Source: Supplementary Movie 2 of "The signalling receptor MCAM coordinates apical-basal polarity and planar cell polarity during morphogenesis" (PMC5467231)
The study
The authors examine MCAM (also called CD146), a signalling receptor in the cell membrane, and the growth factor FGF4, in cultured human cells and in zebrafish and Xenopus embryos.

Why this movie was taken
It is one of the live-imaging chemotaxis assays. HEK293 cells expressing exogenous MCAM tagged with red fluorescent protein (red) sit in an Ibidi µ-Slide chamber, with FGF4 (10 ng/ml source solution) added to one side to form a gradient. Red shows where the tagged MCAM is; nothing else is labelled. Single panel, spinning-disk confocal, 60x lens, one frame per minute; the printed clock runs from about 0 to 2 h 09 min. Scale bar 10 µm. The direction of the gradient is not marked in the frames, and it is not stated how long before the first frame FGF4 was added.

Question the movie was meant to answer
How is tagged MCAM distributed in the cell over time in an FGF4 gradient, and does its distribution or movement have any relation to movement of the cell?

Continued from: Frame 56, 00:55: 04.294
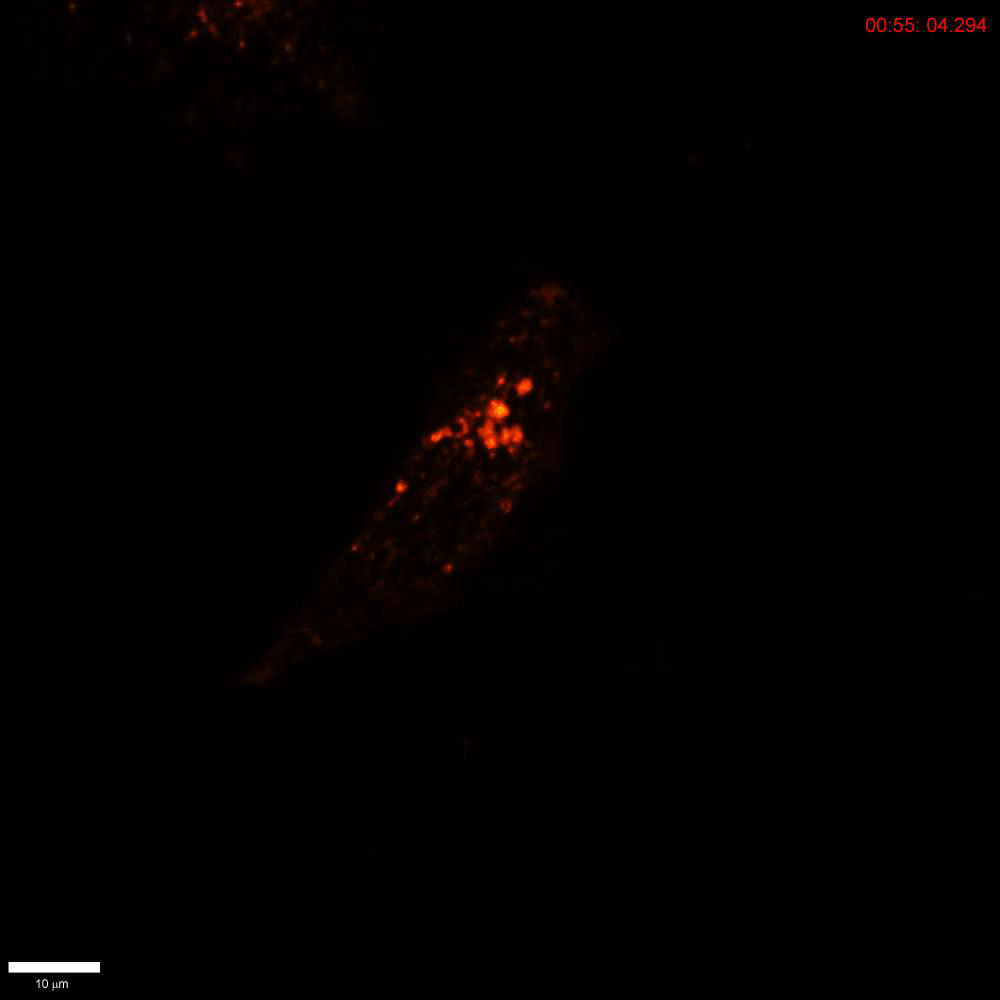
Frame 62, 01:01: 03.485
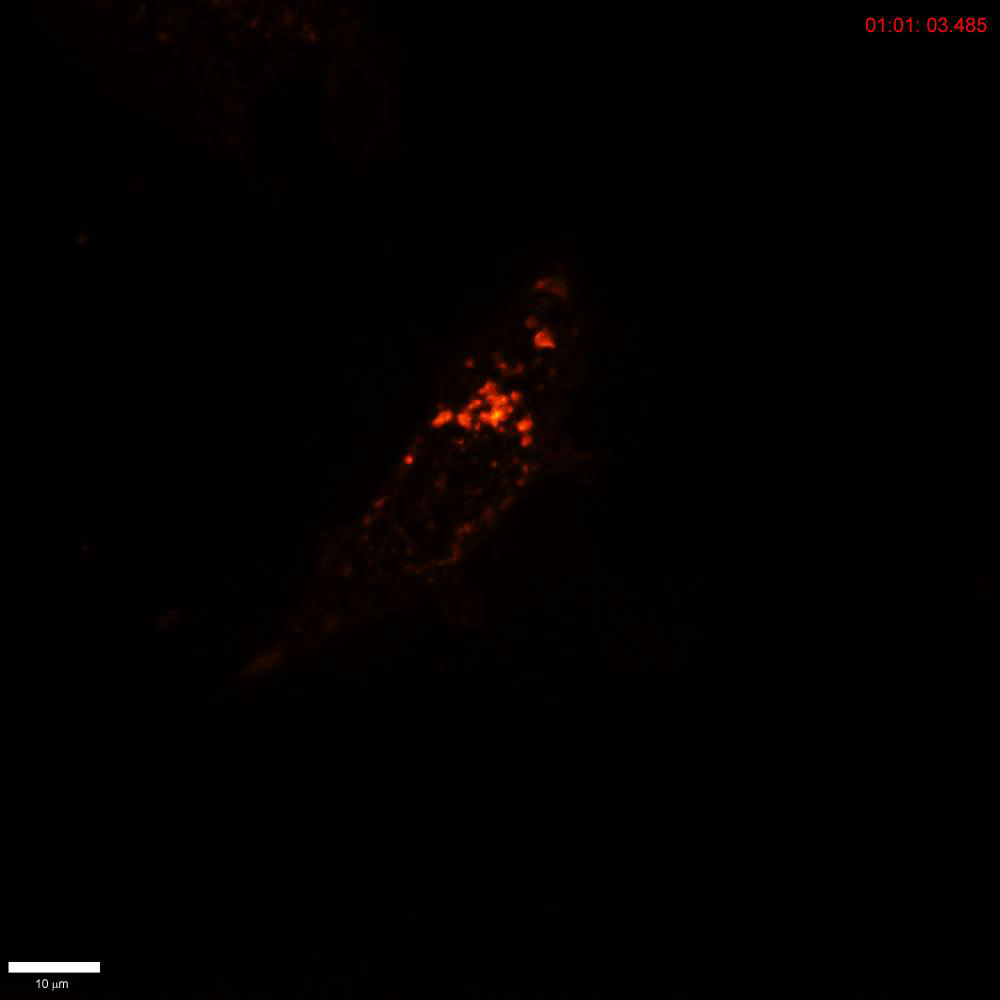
The cell sends one large MCAM-bearing compartment on a directed run toward the tapered tip. It leaves the pool's edge after about 56 minutes, covers roughly 5 µm in two minutes while briefly elongating along its path, then largely halts short of the tip. This start-and-stop course fits motor-driven endosome transport better than diffusion, although the motor and track are unseen. The tip itself hardly advances, so cargo delivery and edge movement remain uncoupled here.

The rest of the pool regroups and shifts perhaps 2 µm the same way, with its bodies changing shape repeatedly; at least some of the earlier coarsening was therefore probably reversible clustering rather than fusion. Puncta again line the nuclear border on the side that retracted, so carriers have returned there. Faint MCAM also marks the thin corner's anchored end more distinctly.

From about 58 minutes, a dim margin spreads from the flank beside the pool and becomes spike-like, probably exploratory protrusion. The side that let go has stopped drawing in. Both anchors hold, and no migration is evident.

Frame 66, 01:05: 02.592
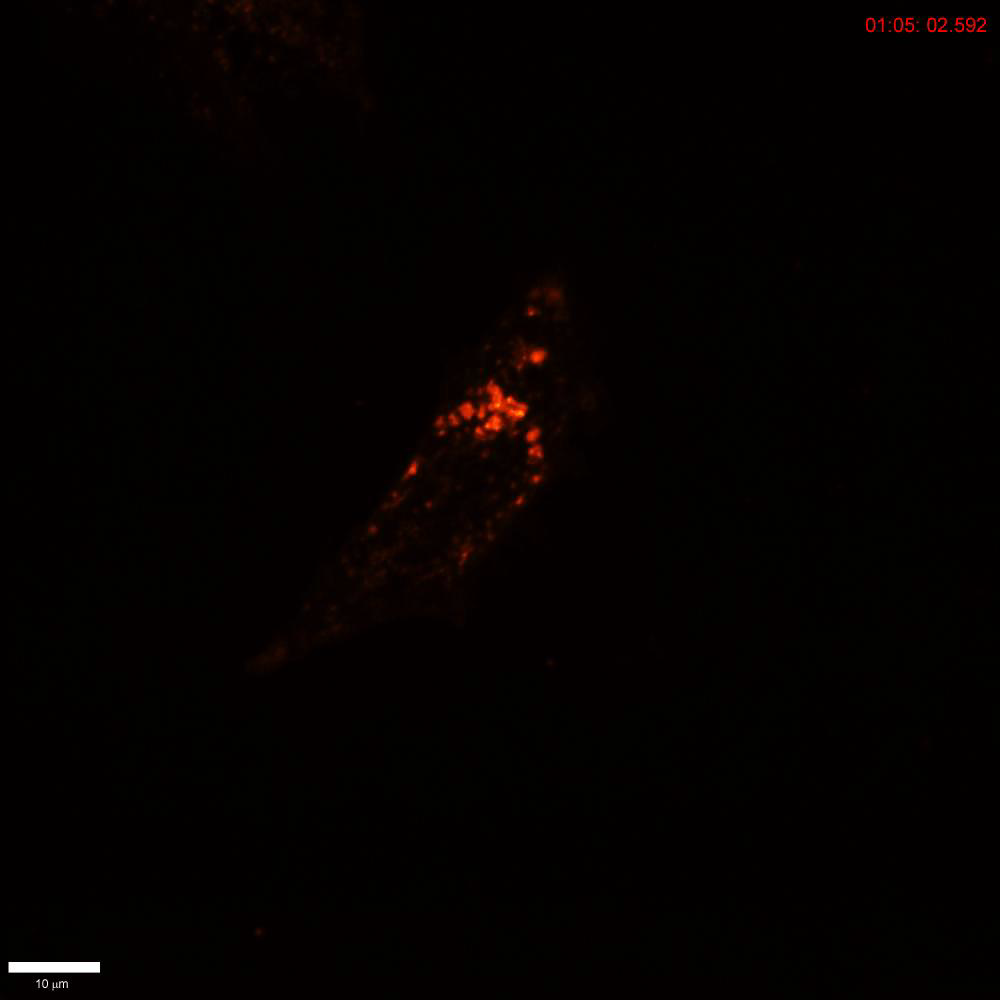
The cell is again probing sideways without travelling, while its MCAM carriers spread from the main pool along both sides of the presumed nucleus. Beside the pool, the spike broadens within a minute, then fades. On the side vacated earlier, a faint lobe already present reshapes into a thin web with a concave edge running toward the thin corner. This could mean renewed adhesion, although the lobe gains little ground and both end anchors hold.

The large compartment sent toward the tapered tip backs off by 1-2 µm in small reversals, so its run was not a committed one-way delivery; opposing motors or loose tethering could explain this. Large MCAM bodies now form a chain along the nuclear border below the pool. A thread-like row near the lobe condenses into a bright clump by about 64 minutes, then dims. MCAM thus visits the base of this protrusion only briefly, and focal change could contribute; no stable receptor front or rear forms.

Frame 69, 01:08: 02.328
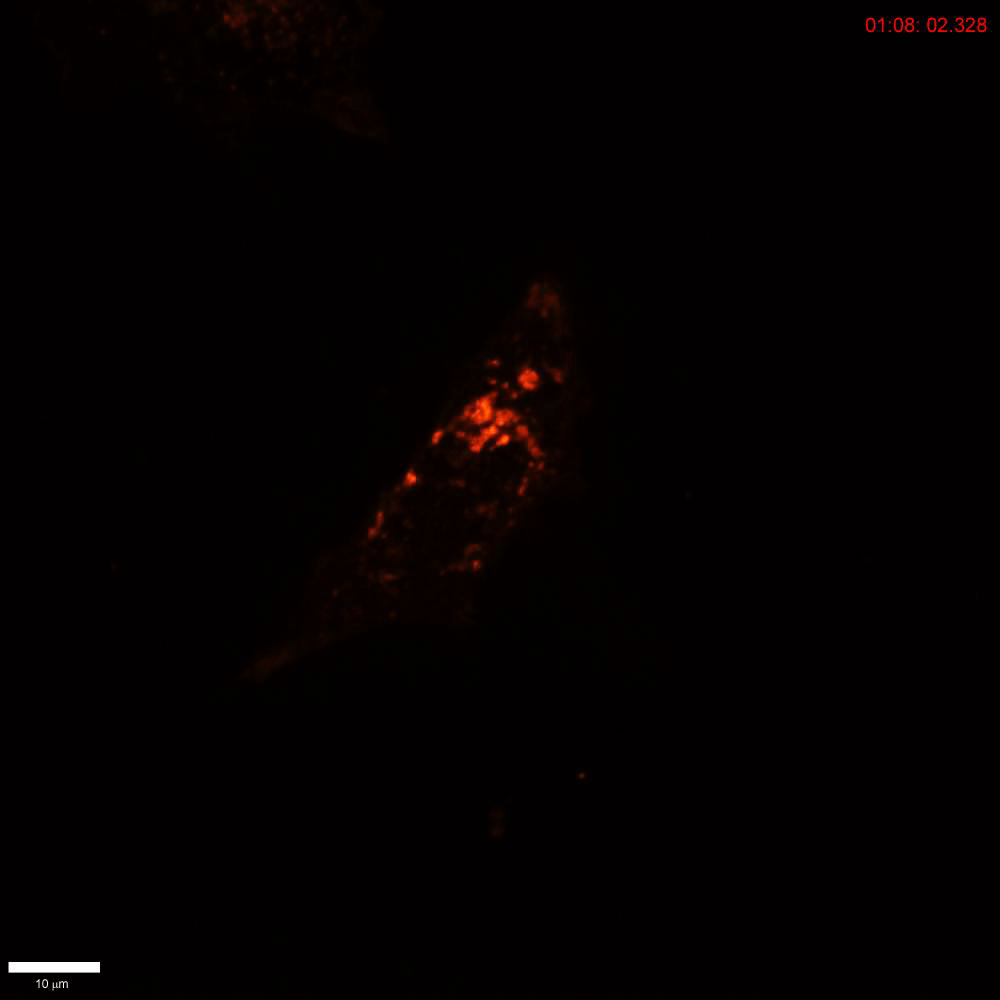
The cell is drawing its MCAM carriers back from the tapered tip while its body stays put. The large compartment sent toward that tip returns about 2.5 µm, mostly in the first two minutes, then pauses. The main pool moves perhaps 1-1.5 µm the same way, so part of the return may be shared organelle movement rather than separate cargo transport. Both anchored ends shift by only about 1 µm or less. A minus-end motor such as dynein could pull endosomes toward the cell centre, but it is not visible.

The returning compartment passes through a hooked shape to a rounder body about 2 µm across with a dimmer notch. This fits MCAM on the membrane of a swollen endosome, or a tight vesicle cluster.

Beside the nucleus, the chain on the vacated side merges into an arc, separates and thins, while carriers persist on the opposite flank. Puncta toward the thin corner fade, perhaps partly through focus. The web keeps its concave edge without advancing, so MCAM movement toward the nucleus still has no matching cell displacement.

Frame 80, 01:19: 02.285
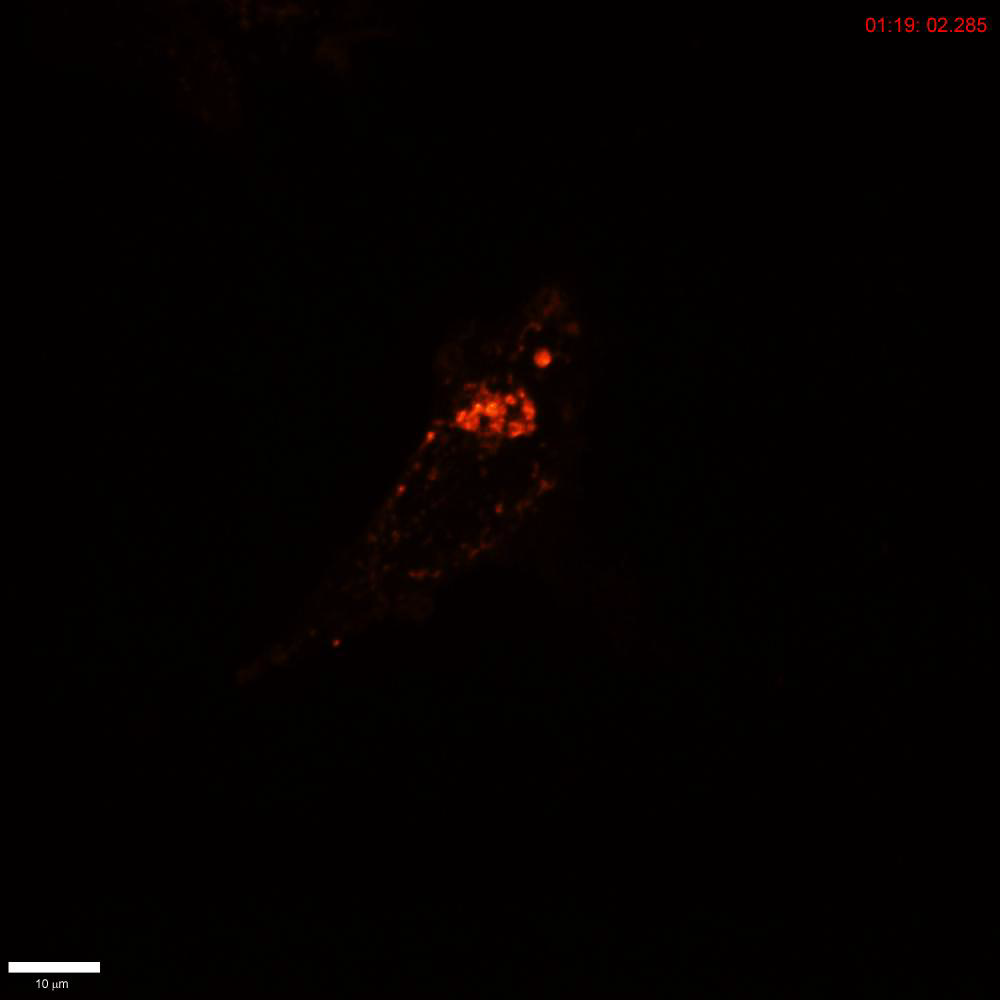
The cell reaches out again toward the anchorage it abandoned. The web on the vacated side withdraws early, but from about 75 minutes a broad, MCAM-poor lobe grows there, and by 77-79 minutes it has lengthened into an arm more than 10 µm long. The arm points at the faint MCAM-bearing remnant still lying at the old anchor site, and it remains in place, though dim, at the end. Residual adhesions or retraction fibres could be guiding it; no adhesion marker confirms this. A faint lobe also appears beside the tapered tip.

Meanwhile the large MCAM compartment completes a return trip. It reaches the pool at about 71-72 minutes and briefly cannot be told apart from it, then what is probably the same body re-emerges at about 73 minutes and travels roughly 4 µm toward the tapered tip, fastest at the start. This suggests opposing motors keep exchanging control. The compartment ends smoother, rounder and more evenly filled, perhaps a mature endosome with MCAM on inner membranes, though a focal shift could also hide its notch.

The pool gathers the bodies that had arced around the nucleus into a dense cluster with small dark gaps, leaving only fine puncta along both flanks. MCAM neither leads nor fills the new arm.

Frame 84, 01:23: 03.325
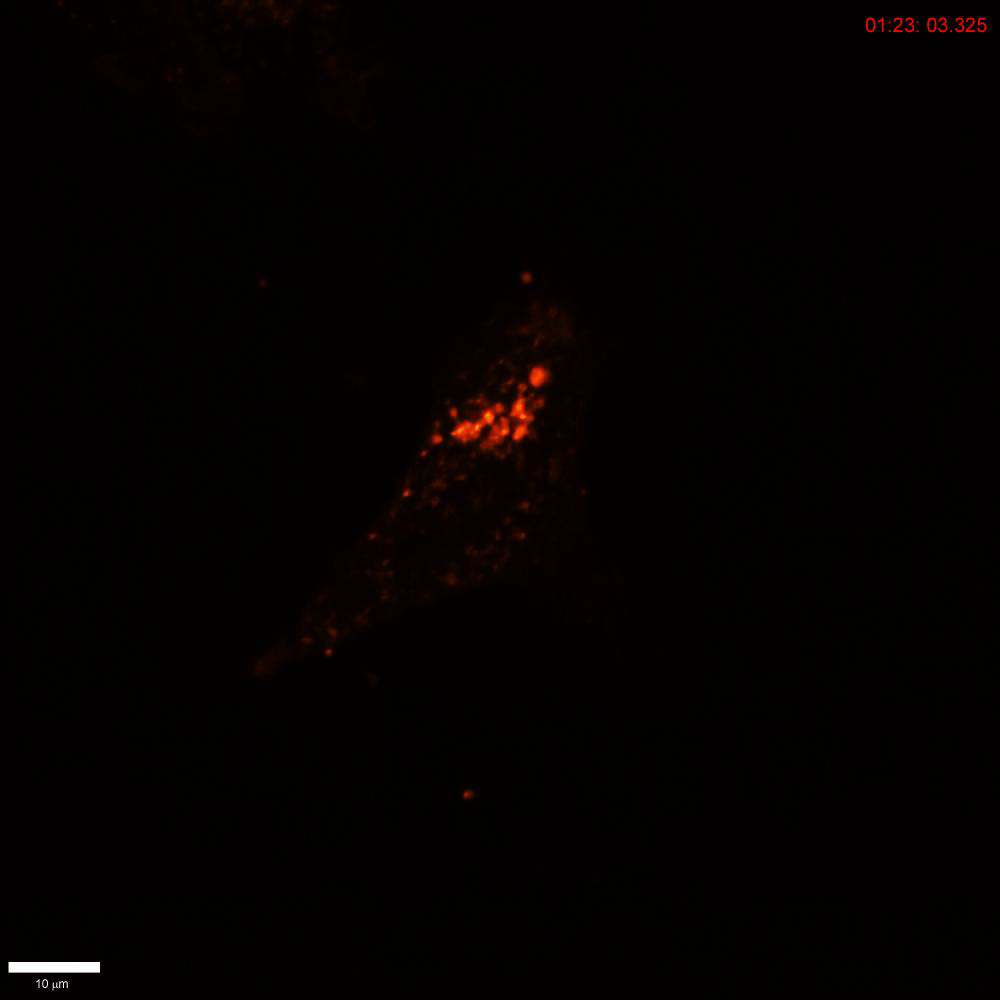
The cell is respreading into the arm on its vacated side while its ends draw in slightly. The thin, MCAM-poor arm stays extended to the neighbourhood of the old anchor site, and its base widens into a sheet, so the concave edge between it and the thin corner moves outward by 1-2 µm. The cell is probably rebuilding a third attachment. Meanwhile the thin corner draws in by nearly 2 µm, mostly in the first three minutes, and the dim tapered tip recedes by about 1 µm. These ends move in opposite directions, so drift does not explain them; tension may be shifting from the old axis as the third corner takes load, though focus may blur the tip.

The large MCAM compartment slips back about 2 µm toward the pool, mostly early on. It stretches into a teardrop pointing at the tapered tip, then rounds up, as if pulled by motors or a membrane tether. The pool loosens into a branched chain, with carriers briefly lining the long flank, but MCAM does not gather in the arm. An isolated spot beyond the tapered tip resembles others far away, so it is probably floating material rather than shed receptor.

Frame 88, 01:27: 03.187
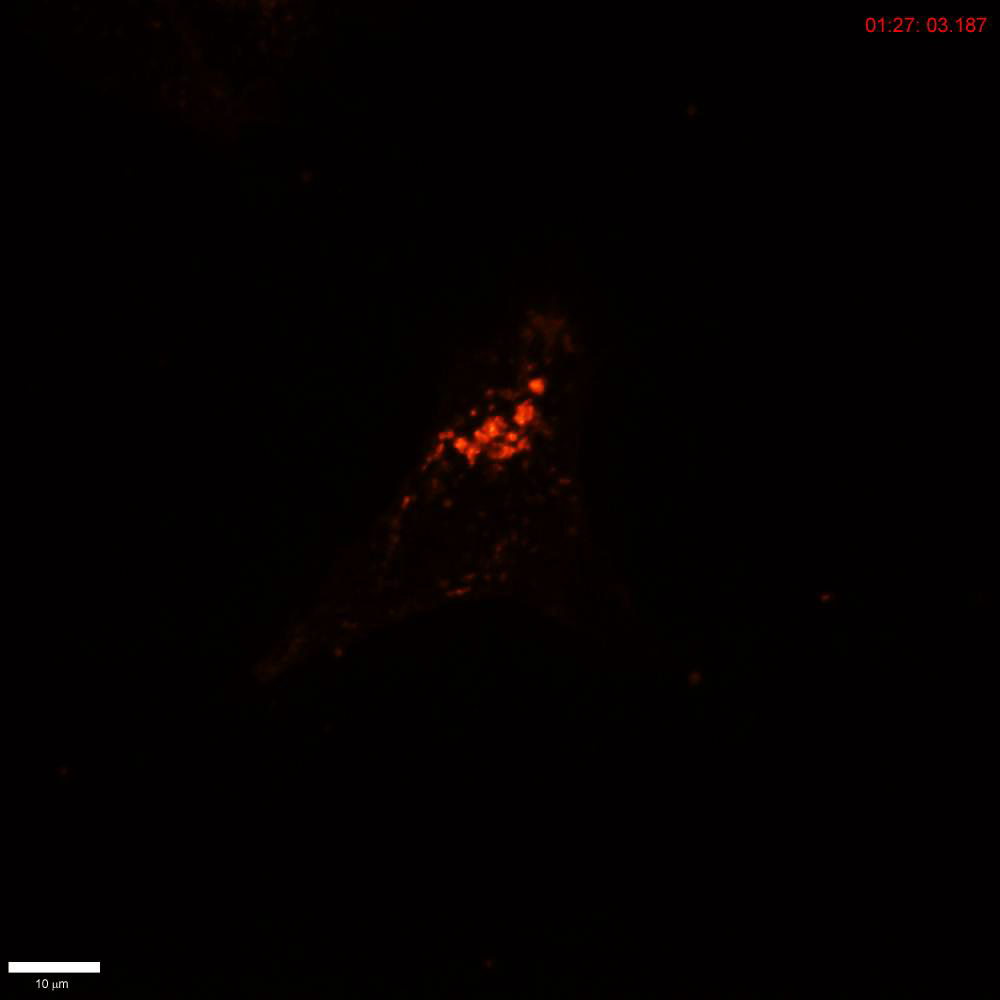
The cell is holding a three-cornered stance again and is filling it in, while its MCAM carriers line up around the presumed nucleus. The arm on the vacated side stays faint but persists, and the concave edge running from it to the thin corner advances by nearly 2 µm. The thin corner itself does not move and the tapered tip recedes by less than 1 µm, so this is local spreading rather than drift. That persistence supports renewed attachment there, although no adhesion marker confirms it. The pool shifts about 1 µm toward the nucleus, the same way as the advancing edge.

The pool repeatedly packs and loosens, finishing as several coarse bodies. Spaced puncta on the long flank give way to a thin, curved file continuous with the pool, and a short row appears near the concave edge at the last minute. These probably mark vesicles following microtubules past the nucleus, though direction is unresolved. The large compartment stretches, then rounds and looks smaller, perhaps by losing membrane or slipping out of focus. MCAM still does not concentrate in the arm, so the spreading edge advances without a receptor store of its own.

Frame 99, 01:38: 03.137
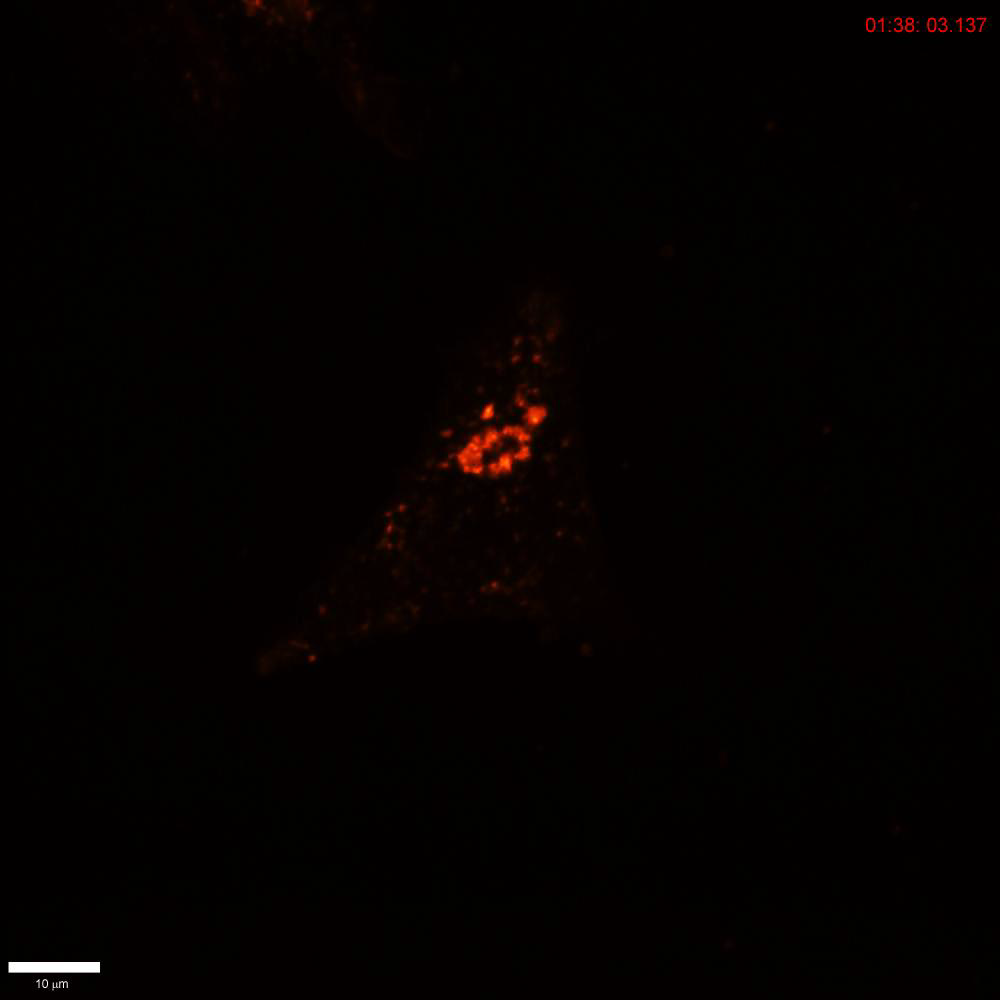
The cell keeps respreading on its vacated side and packs its MCAM-bearing compartments into a ring. The third arm broadens at its base: cytoplasm fills in behind it, the concave edge advances another 3 µm or so, and a faint tip still reaches the old anchor site. The thin arm is thus becoming a wide corner, which fits strengthening attachment, though no adhesion marker shows it. The thin corner holds, and the tapered tip narrows and gains roughly 2 µm, with more puncta behind it late on. The pool moves 1-2 µm the opposite way, toward the nucleus and in step with the spreading side.

By about 94 minutes the pool's coarse bodies have drawn together around small gaps, and by 96-98 minutes they enclose a signal-poor core in a ring roughly 7-8 µm long. Golgi membranes or recycling endosomes gathered around a centrosome could produce this pattern, but without those markers it remains a guess.

The large compartment moves back to the pool's edge and stays distinct beside the ring, ending about 3 µm nearer the nucleus. The flank file breaks into a small cluster away from the pool, so that route is again discontinuous. Spreading on one side has not yet become net migration.

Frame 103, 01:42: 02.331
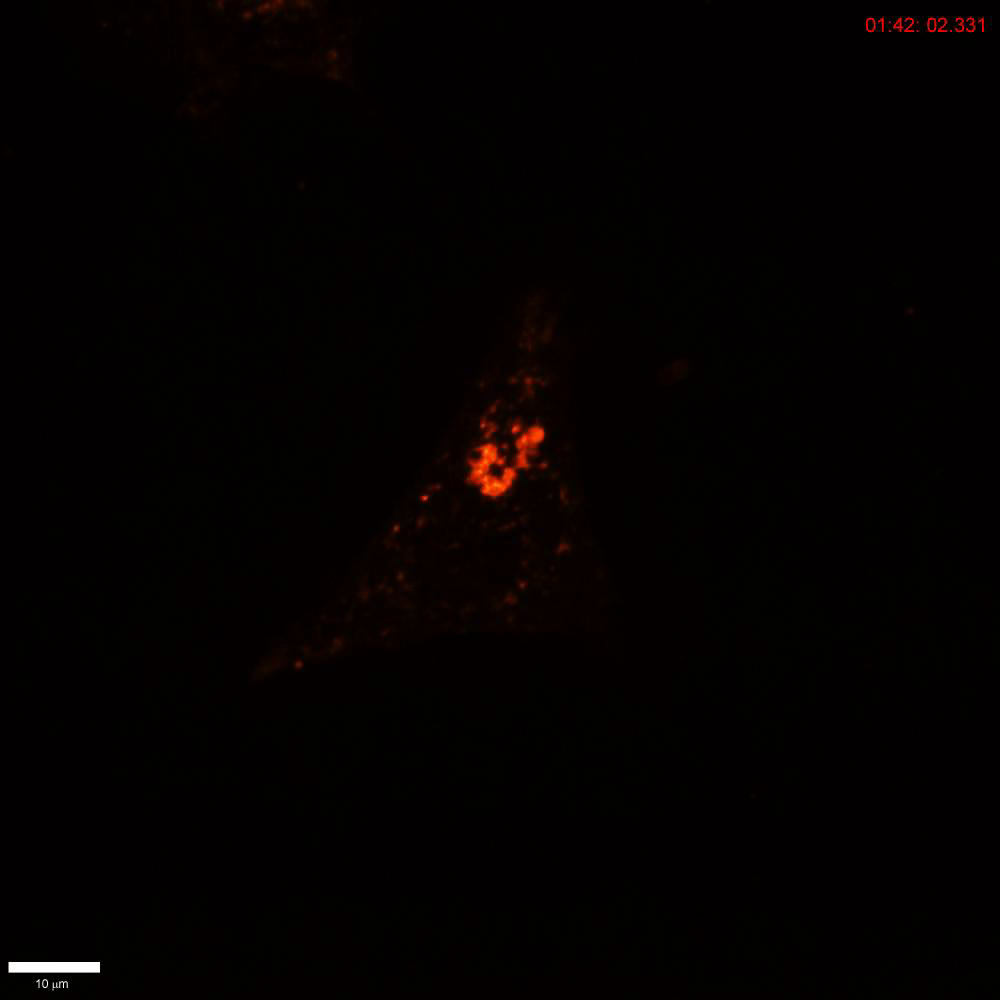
The cell is reworking its MCAM pool, drawing it about 2 µm toward the presumed nucleus while the vacated side goes on spreading: the concave edge advances another 1-2 µm in the same direction. The thin corner and tapered tip move only about 1 µm or a little more, so stage drift does not explain the shift. The pool may therefore be carried with the cell body as it settles back into its third corner, or be pulled with it by dynein acting around a centrosome. The large compartment moves inward with the pool, which suits either shared cause.

The ring was not a stable organelle shape: it loosens within a minute or two, is briefly drawn out toward the long flank, then regathers into a smaller ring with an arm touching the large compartment. The flank cluster stretches into spaced puncta nearer the pool, and others appear along the vacated side, consistent with traffic past the nucleus in both regions.

The neighbouring expressing cell does retract. Its margin facing this cell holds until about 100 minutes, then withdraws roughly 10 µm, mostly in the last minute, suggesting adhesion release. A bright MCAM spot near its shortened edge could be compacted receptor.

